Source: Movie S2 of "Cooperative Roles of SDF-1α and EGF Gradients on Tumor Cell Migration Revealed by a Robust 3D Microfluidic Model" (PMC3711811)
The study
The authors embed human breast cancer cells (MDA-MB-231) in 3D type I collagen inside a microfluidic device and test how gradients of the chemokine SDF-1α (CXCL12) and of the growth factor EGF, alone or together, affect cell migration.

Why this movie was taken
It is an example of cell tracking in an SDF-1α gradient of 56 nM/mm without added EGF; a companion movie shows the control with no gradient. Cells in 1.5 mg/ml collagen fill the center channel, 400 µm wide, seen from above. SDF-1α solution and buffer flow in separate side channels, outside the agarose ridges; the high-concentration side is on the right. Cells sat in the device for 24 h before flow began, and imaging starts with the flow. Bright field, 20x objective, one fixed plane near mid-depth, so cells above or below it can look blurred. There is no fluorescent marker: colored dots and lines are tracks of selected cells, made by hand. Frames are 8 min apart, for 16 h (about 120 frames).

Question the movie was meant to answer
How do the cells move and what shapes do they take over time in this gradient, and does their movement have any relation to its direction?

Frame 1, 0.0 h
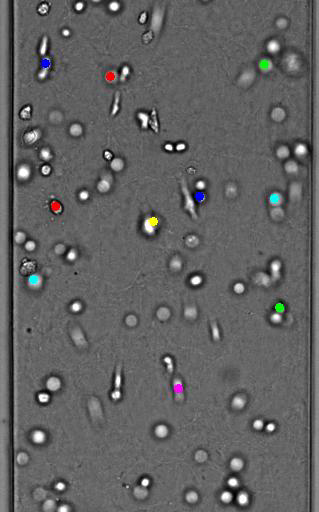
The system is a population of human breast cancer cells, MDA-MB-231, dispersed singly in a collagen I network. To move through it, such cells typically polarize, push out actin-rich protrusions, grip fibers through integrins and pull the rear forward, squeezing through pores or digesting matrix. They can also move as rounder, contractile cells with weaker adhesion. SDF-1α binds CXCR4, a Gi-coupled receptor whose signaling to PI3K and Rac can promote protrusion. A cell could read a gradient from the difference in receptor occupancy across its body, so the experiment asks whether SDF-1α steers cells up-gradient, only makes them more motile, or does neither.

Flow is just starting, so SDF-1α has probably not yet diffused through the agarose into a stable gradient, and this frame is close to a baseline. After 24 h in the gel most cells are still round, without obvious protrusions, though fine ones could be missed in bright field, especially on out-of-focus cells. A minority are already spindle-shaped, mostly lying along the channel, across the future gradient, perhaps guided by collagen fibers aligned during filling. Closely apposed round pairs may be recently divided daughters or merely neighbors. The tracked cells have no paths yet, so shape alone cannot tell us who will migrate.

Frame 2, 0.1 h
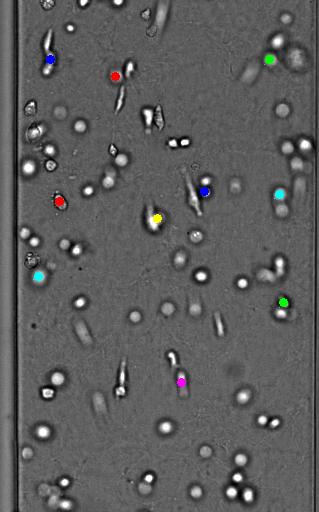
A few cells are already remodelling their shape while the population stays in place. The whole field, channel wall included, has shifted by several micrometres toward the SDF-1α side. That is stage or device drift, so the matching shift of the tracked cells is not chemotaxis.

Relative to their neighbours, some cells do change. A bright cell lying against the tracked mid-channel cell now has a blurred extension along the channel. A small rounded cell closer to the low-SDF-1α wall has become diamond-shaped, and one cell of the side-by-side pair has lengthened, with a small knob at its lower end. Minutes fits actin-driven protrusion, probably with myosin tension reshaping the cell body. The focal plane is also moving, because many blurred cells sharpen at once, so part of these processes may simply have come into view.

These extensions run mostly across the gradient axis, perhaps along collagen fibers. After eight minutes SDF-1α has probably not reached a steady gradient, so this looks like baseline motility. Most round cells remain round.

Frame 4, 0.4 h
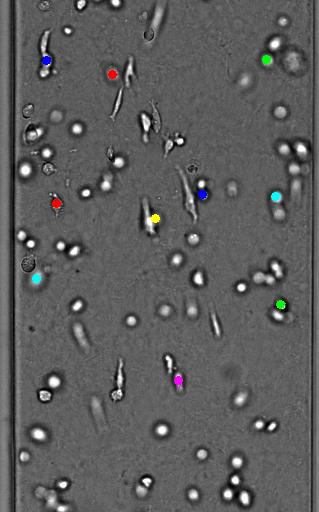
Several cells are polarizing in place, and at least one is reversing, so early motility here is protrusion and retraction with little net travel. The clearest change is in the side-by-side round pair above mid-channel. One partner first becomes angular, then draws out into a teardrop with a tail along the channel, while the other stays compact. Actin protrusion and new adhesion to collagen would explain this; if they are recent daughters, it could be respreading after division.

The short cell near the top roughly doubles in length, and the bright cell beside the tracked mid-channel cell becomes a spindle of roughly 45 µm. Real elongation is likely, but the moving focal plane could have revealed part of it, since its tips appear first as blurs. Conversely, an out-of-focus elongated cell near the high-SDF-1α side rounds up within eight minutes, probably by contractile retraction, though tilting out of plane is possible.

New extensions still lie mainly across the gradient. The field has drifted back toward the low side, so the tracked cells' common shift is not migration.

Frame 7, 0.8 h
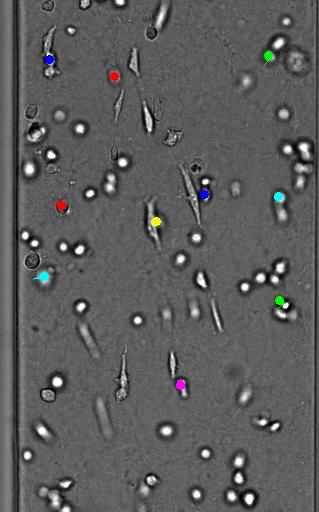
Cells are extending and retracting protrusions within tens of minutes, still with little net travel. The spindle beside the tracked mid-channel cell lengthens steadily by about a third and thins, consistent with continued protrusion and adhesion to collagen at its tips. A small cell above it becomes a teardrop trailing a fine process, and the cell beside the lower mid-channel tracked cell becomes a spindle. Most of this elongation is along the channel.

Other cells lose polarity. The tracked cell near the low-SDF-1α wall, which had put out short points by 0.4 h, pulls them in and rounds up, probably by actomyosin contraction as adhesions release. In the former teardrop pair, the compact partner spreads, the tail shortens, and both gather into one ragged cluster; overlap or contact is likelier than fusion, and this gives no support to my earlier idea of respreading daughters.

After allowing for renewed field drift toward the SDF-1α side, one low-side tracked cell gains only about 5 µm up-gradient and others do not follow. Chemotaxis is not evident.

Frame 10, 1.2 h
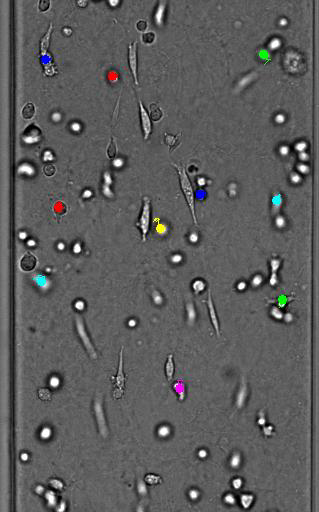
The cells are still cycling quickly between spread and contracted shapes, with no shared direction. Just below mid-channel, a short cell stretches into a spindle and rounds up within about eight minutes, then stays round. That speed fits actomyosin contraction with release of adhesions, though rounding for mitosis is possible. A spindle beside the tracked mid-channel cell shortens to a stubby diamond, then re-extends along the channel, so retraction need not end its polarity.

The tracked cell itself, now seen clear of that spindle as a separate, out-of-focus cell, moves roughly 10 µm up-gradient and a similar distance along the channel after drift correction. The low-side tracked cell that had gained 5 µm up-gradient gains no more.

The lower tracked cell near the SDF-1α side sends thin branches both up- and down-gradient, while a blurred cell near the top elongates obliquely. Protrusion is therefore not confined to the channel axis, but these cells show no clear gradient bias.

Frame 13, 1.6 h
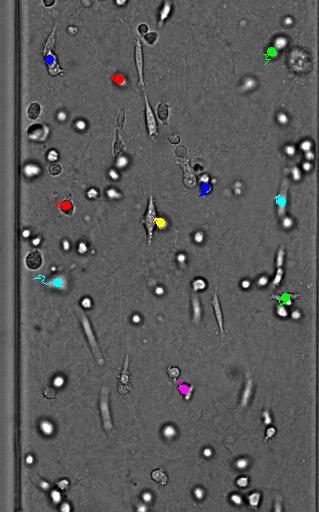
The clearest directed event so far is one cell moving up-gradient: the blurred tracked cell near the low-SDF-1α wall resumes its advance, gaining roughly 10 to 15 µm beyond field drift in 24 minutes. Its tapered end now points down-gradient, like a trailing rear, so it probably has a front-rear axis along the gradient. This is not yet chemotaxis: the mid-channel tracked cell gives back much of its earlier gain, and most tracked cells barely move.

Contraction dominates elsewhere. The long spindle above mid-channel withdraws its lower process and roughly halves its length over 16 to 24 minutes, leaving a broad body, probably as adhesions release under myosin tension. The spindle beside the lower mid-channel tracked cell and the oblique cell near the high side each round up within about eight minutes, again without regard to axis.

The ragged cluster resolves into two separate round cells, supporting contact or overlap over fusion, although division cannot be excluded.

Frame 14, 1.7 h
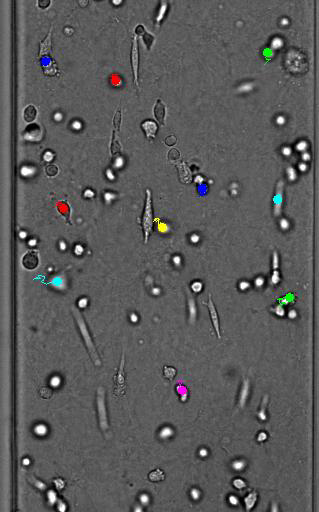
The cells keep switching between spread and contracted states, and three tracked cells now move up-gradient while most barely move. After allowing for the field's shift toward the low side, the lower tracked cell near the SDF-1α side gains roughly 10 to 12 µm and its two-sided branches are no longer distinct, probably as one side came to dominate, though the marker hides much of it. The mid-channel tracked cell gains about 8 µm, again reversing direction, and the low-side one about 5 µm more. Three movers do not establish chemotaxis, particularly with the gradient probably still forming.

A long spindle above mid-channel collapses toward its lower end, shrinking from about 65 to 30 µm in eight minutes, which fits adhesion release at its upper end followed by myosin-driven recoil. Its oval neighbour lengthens along the channel. The recently rounded blurred cell near the high side re-extends, now mostly along the gradient axis, so its rounding was reversible and not mitotic.

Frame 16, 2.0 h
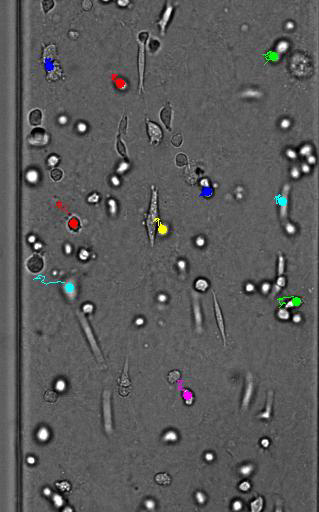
A tracked cell near the low-SDF-1α wall makes the clearest protrusion-and-contraction step so far. Its tapered process points mainly along the channel, the body advances toward it, and within 16 minutes the cell is round where the tip had been, about 18 µm on after drift correction. This fits a leading process anchored to collagen and myosin pulling the body forward as the rear releases. Only about 7 µm of that step is up-gradient.

The blurred tracked cell below it gains another 8 µm or so up-gradient while lengthening along the channel, so its travel and shape axes need not match. The mid-channel tracked cell slips back about 6 µm, and the lower high-side one nearly stops, weakening the hint of shared up-gradient movement at 1.7 h.

Elsewhere, a spread cell in contact with the upper-left tracked cell withdraws its upper process without clear travel, and an angular cell above mid-channel lengthens. Retraction alone therefore does not predict migration.

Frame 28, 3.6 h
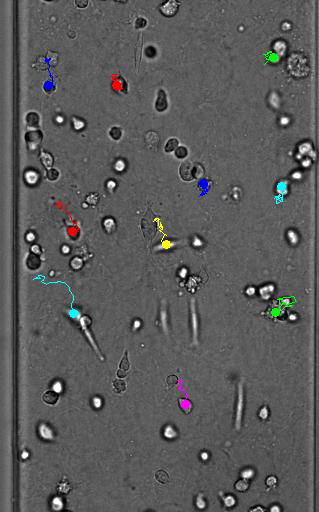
The cells now travel mainly along the channel, across the gradient. After drift correction, the low-side tracked cell that led the up-gradient movers turns and covers about 35 µm along the channel but only 10 µm up-gradient. It nearly stops after about 3 h beside a round cell and a spindle; contact could be halting it, though it is blurrier than they are and may lie at another depth. The lower high-side track shifts roughly 20 to 25 µm down-gradient, nearly all after 2.8 h, into a body whose ragged protrusion points that way. Several cells overlap there and a bright one stays at the old position, so the track may have changed cells. Neither track supports chemotaxis.

Several spindles retract or round up, including the mid-channel spindle, which loses its upper process within about 16 minutes, probably through adhesion release and myosin tension. A round cell below it breaks into bead-like lobes within about 16 minutes, by 2.6 h, and the spindle beside it collapses: pressure-driven blebbing or early death could explain the beads.

The upper-left tracked cell moves nearly 30 µm along the channel, leaving two spread cells behind.

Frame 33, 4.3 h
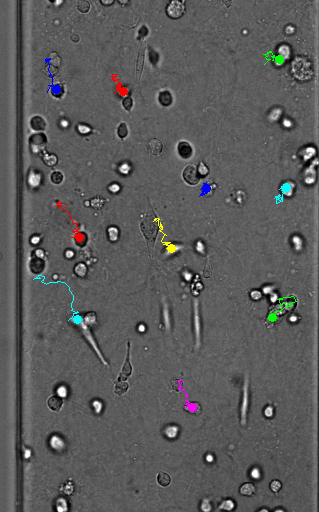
Most tracked cells nearly stall while others keep reshaping. After drift correction, several gain only about 3 to 5 µm, and the low-side tracked cell stays beside its spindle-shaped neighbour. The lower high-side track is the exception. It gains roughly another 10 µm down-gradient within an outline drawn out obliquely, close to its direction of travel. That outline probably contains two overlapping cells, so polarization away from the SDF-1α source is not established.

Along the channel, a teardrop cell below mid-channel extends its upper process by roughly 15 to 20 µm, consistent with actin protrusion along collagen. A pear-shaped cell above mid-channel rounds up by about 4.0 h. Near the high side, a blurred cell elongates obliquely, then shortens within about 8 minutes, probably through contraction.

Two adjacent dark cells come to share one outline by 4.2 h; the darker lens where their outlines cross makes overlap in depth likeliest. The ragged cluster condenses into bead-like lobes, making death somewhat likelier than motile blebbing.

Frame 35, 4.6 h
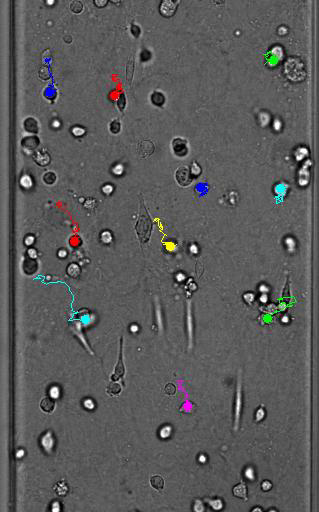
Several cells repolarize, and the mid-channel tracked cell makes a quick protrusion-and-contraction step up-gradient. It starts with a bright process toward the SDF-1α side. Within eight minutes its body moves about 12 µm, mostly that way, and becomes compact, as if myosin pulled it toward an anchored front, then it slips back slightly. Most other tracked cells gain under 5 µm, so this is not population chemotaxis. The low-side tracked cell moves about 20 µm up-gradient, past the spindle's upper end and its round neighbour. It stays blurred while that neighbour stays sharp, so it probably crossed at another depth, although a switch of the hand-made track cannot be excluded. The spindle's process shortens after 4.4 h, leaving a faint thread, probably through adhesion release.

Near the high side, a pointed spindle emerges along the channel from the oblique body while the tracked cell stalls, which supports two overlapping cells there. Beside the upper mid-left tracked cell, another becomes a spindle along the channel.

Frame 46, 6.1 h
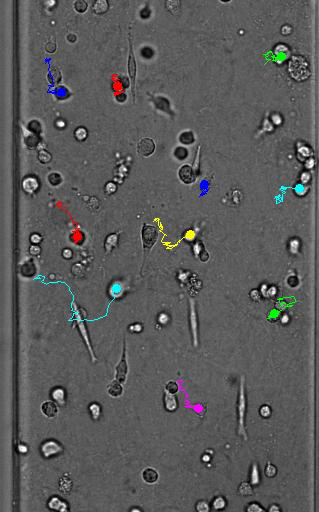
The tracked cells show their strongest shared up-gradient movement yet. After drift correction, five of ten gain about 10 µm or more, two gain less and three barely move. Direction sensing could explain this, but so could chance in so few hand-picked cells.

The low-side tracked cell leaves its spindle-shaped neighbour, stretches obliquely, then rounds up after 5.4 h while continuing along roughly that axis, nearly 40 µm both up-gradient and along the channel. Protrusion followed by contraction of the rear fits. A round cell stays beside the spindle, which favours crossing over track-switching at 4.6 h. The mid-channel spindle loses its upper process and extends a lower one, reversing polarity along the channel.

Above mid-channel, the two dark cells that overlapped at 4.2 h slide apart by 5.1 h. Two outlines stay visible throughout, so this is parting of neighbours rather than division. A bright cell below them draws out a long process along the channel, and a nearby round cell becomes a beaded cluster between 5.5 and 5.8 h, suggesting apoptotic fragmentation.

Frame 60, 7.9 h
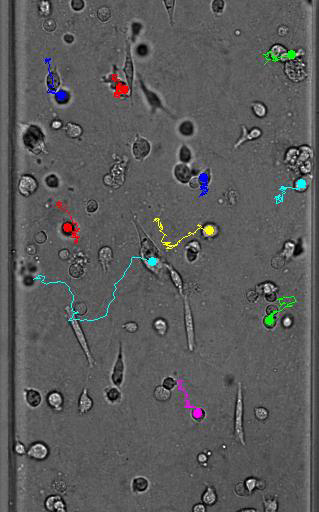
Movement is concentrated in three persistent cells travelling up-gradient, while most tracked cells gain under 10 µm. After drift correction, the low-side tracked cell gains about 50 µm toward SDF-1α and nearly 40 µm along the channel. It travels while rounded until about 6.6 h, then by 7.3 h stretches along the gradient with its taper pointing down-gradient. That taper is gone by 7.9 h, when the cell overlaps the mid-channel spindle, consistent with rear retraction. The mid-channel tracked cell gains about 30 µm, first holding a process up-gradient and later rounding. The upper high-side cell gains about 18 µm, leaving a round neighbour and skirting a large granular cell, with a process toward the SDF-1α side by 7.7 h. Persistence like this fits direction sensing, but the mid-left tracked cell backtracks about 9 µm, so a population response remains unproven.

The mid-channel spindle's body moves about 20 µm toward its lower process and trails a long upper one, consistent with a front pulling the body. A small rounded cell below it becomes a spindle, forming an end-to-end chain with its neighbours, perhaps along shared collagen fibers. The beaded cluster beside it fades, supporting death and disintegration, though defocus could contribute.

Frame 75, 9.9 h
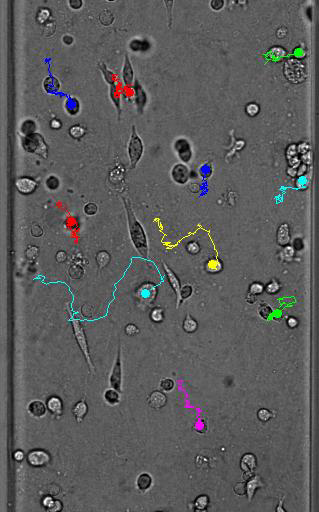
Two of the three persistent up-gradient movers lose that direction, showing that polarity here lasts hours but can be reset. The low-side tracked cell first gains about 15 µm toward SDF-1α, then stretches obliquely across a neighbouring spindle. From 9.3 h its body shifts toward the down-gradient end and is round there by 9.9 h, just over 20 µm back, probably as adhesions at the former front release under myosin tension. The mid-channel tracked cell moves about 45 µm along the channel, half of it in the first 24 minutes, but only 5 µm up-gradient. The upper high-side cell gains another 12 µm or so by about 8.7 h and then stalls close to the channel wall, where it has little room left.

Several other tracked cells make small up-gradient gains, up to about 16 µm, so a weak bias remains possible.

Untracked spindles also travel or retract along the channel. One near the high side collapses its upper process within about 16 minutes, after 8.1 h, and its body ends roughly 65 µm further along the channel by 9.9 h. The mid-channel spindle slides back toward its upper process, so a process that had trailed now leads. Its chain breaks as the lowest partner rounds, so the alignment was transient.

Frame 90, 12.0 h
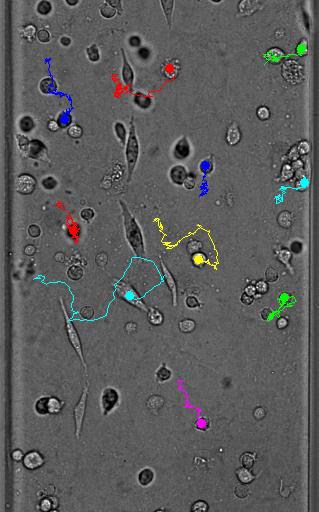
Motility passes to a different cell, so persistence here is episodic for each cell. The upper tracked cell, which had mostly jittered among clustered spindles, breaks out and covers nearly 60 µm up-gradient and 30 µm along the channel after drift correction. It slips past a dark neighbour, stretches by 11.0 h, then keeps moving while rounded and ragged-edged, probably switching from protrusion-led to more contractile movement. Other cells leave the same cluster along the channel in opposite directions, so loosening contacts, not only SDF-1α, could have released it. The dark neighbour itself rounds up between about 11.2 and 11.7 h, and by 12.0 h it lengthens again with a paler middle, probably starting to divide.

The two former up-gradient leaders each retreat 17 to 19 µm. The low-side one re-extends into an oblique spindle, so it has rebuilt polarity. The lower high-side tracked cell reverses, gaining about 12 µm up-gradient; most others gain only 3 to 7 µm, too little to establish chemotaxis.

Elsewhere, a pear-shaped cell elongates along the channel into line with another spindle, while a branched cell near the high side withdraws its arms. A spindle below mid-channel collapses onto its round partner; overlap or engulfment is possible.

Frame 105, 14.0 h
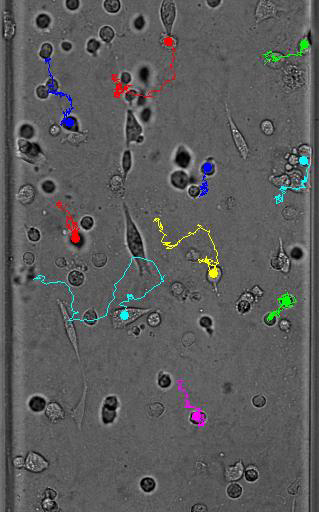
Cell division becomes prominent while migration again runs mostly along the channel. Three cells divide within about an hour. In the loosened upper cluster, the dark rounded cell separates into two equal cells by 12.1 h. A spindle beside it rounds up by 12.4 h with a dark band across its middle, probably a metaphase plate, and splits between 12.9 and 13.0 h into two similar cells lined up along its former long axis. To the low side, a large round cell splits by 12.5 h into two lobes that stay ragged for about half an hour, probably cortical blebbing during late division, and form a compact pair by 13.2 h. So rounding here is not always motile contraction. The other two pairs lie oblique to the channel.

After drift correction, the upper tracked cell gives up its up-gradient course and travels roughly 45 µm along the channel, stalling at a spindle's tip. A tracked cell near the high-side wall also moves nearly 40 µm along the channel, and none up-gradient. The mid-channel tracked cell gains about 19 µm up-gradient haltingly. The low-side leader retreats another 8 µm with its taper toward SDF-1α, so pointed ends do not predict direction. Most others gain little, which weakens the case for chemotaxis.

Above mid-channel, a spindle and its oval neighbour apparently slide past each other, perhaps along shared fibers.

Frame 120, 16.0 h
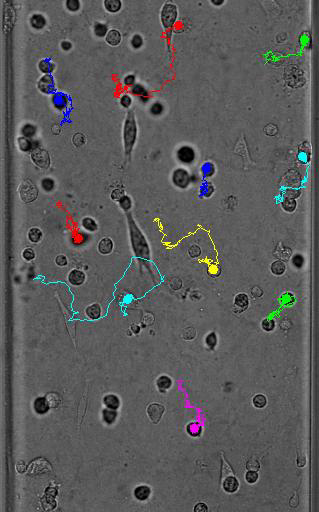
Contraction and movement along the channel dominate the last two hours. Between the two mid-channel spindles, a small cell extends a lower process, draws out beside the larger spindle's upper process, then rounds at its tip, about 50 µm on. It probably pulled itself along that process or a shared collagen fiber. The cell it passes, which sits in the debris of a neighbour that fragmented hours earlier, turns ragged by about 14.3 h and is compact again by about 15 h. Its ragged edge may be reversible blebbing or overlying debris, and so need not mean death.

The low-side leader loses its oblique spindle by about 14.4 h and moves about 20 µm along the channel. The upper-left tracked cell retreats about 16 µm down-gradient while moving 29 µm along the channel. The upper tracked cell slips past its spindle neighbour, gaining about 13 µm up-gradient, nearly all in the last 24 minutes. Other cells barely gain.

Yet over 16 h all ten tracked cells finish nearer SDF-1α, three of them by roughly 80 to 125 µm. That suggests biased wandering, more than the single intervals show, but hand-picked cells need the control comparison.

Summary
MDA-MB-231 cells move through collagen by coupling protrusion and adhesion to contraction. Many change shape within tens of minutes, yet few travel far. At 0.0 h most are round. By 1.2 h more are visible as spindles, mostly along the channel, although a steady change of focus reveals some of these. Cells extend, retract and round up repeatedly, probably by actin assembly and myosin contraction.

Long travel is episodic. The low-side tracked cell turns along the channel by 3.6 h, then runs up-gradient from about 4.6 to 7.9 h, partly while rounded, and later loses that direction. The mid-channel tracked cell gains ground until 7.9 h, the upper high-side one between about 4.3 and 8.7 h, and the upper one breaks out between 9.9 and 12.0 h. Polarity thus persists for hours but can be reset. Two cells fragment into beads, at about 2.6 and 5.8 h, probably dying. Between about 12.1 and 13.0 h three cells divide. At 16.0 h round cells still predominate, alongside a few spindles. CXCR4 signaling could bias these episodes, but the movie shows no receptors or signaling.

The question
Partly answered. Cells wander intermittently and switch between round, spindle and ragged shapes. Spindles mostly lie across the gradient, and shape does not predict direction.

Net movement does relate to the gradient: after drift correction, all ten tracked cells finish closer to the SDF-1α side, by about 8 to 125 µm and 47 µm on average. The smallest gains are within the drift uncertainty, and two cells end against the high-side wall. Along the channel they split evenly, five each way. In the companion control movie, four of ten tracked cells end nearer that side and six farther, averaging about 6 µm the other way, although some travel over 100 µm along the channel. The contrast favours an up-gradient bias. The 3.6, 7.9 and 16.0 h frames show detours, runs and reversals, so this is biased wandering. Hand selection, ten cells per movie and one movie per condition prevent proof of chemotaxis.

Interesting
1. Some cells travel far while rounded (low-side cell, about 5.4 to 6.6 h; upper cell, after 11.0 h). They may switch from protrusion-led to contractile, amoeboid-like migration. Confidence is moderate, because thin protrusions are hard to see, and in another CXCL12 gradient assay in collagen round cells of this line were slower than elongated ones (PMC13345270). Test: image F-actin and myosin in 3D, and inhibit ROCK or matrix proteases.

2. Spindles align along the channel, and several reverse or slide along that axis (1.2, 7.9, 16.0 h). Collagen aligned during filling may guide cells across the chemical cue; in other 3D work, fibers perpendicular to a gradient reduced chemotaxis of breast cancer cells compared with parallel ones (PMC10081505). The alignment is clear; the cause is a guess. Test: image fibers by reflectance or second-harmonic microscopy, and vary their orientation relative to the gradient.

3. A spindle in the upper cluster rounds up and divides along its former long axis (12.4 to 13.0 h), while two other divisions lie oblique to the channel. Cells may retain a memory of matrix-set polarity through mitosis, as adhesion geometry orients division in other cultured cells (PMC4910015). The divisions are probable; memory is speculative, resting on one clear case. Test: label chromatin and adhesions, score many divisions, and block β1 integrin.

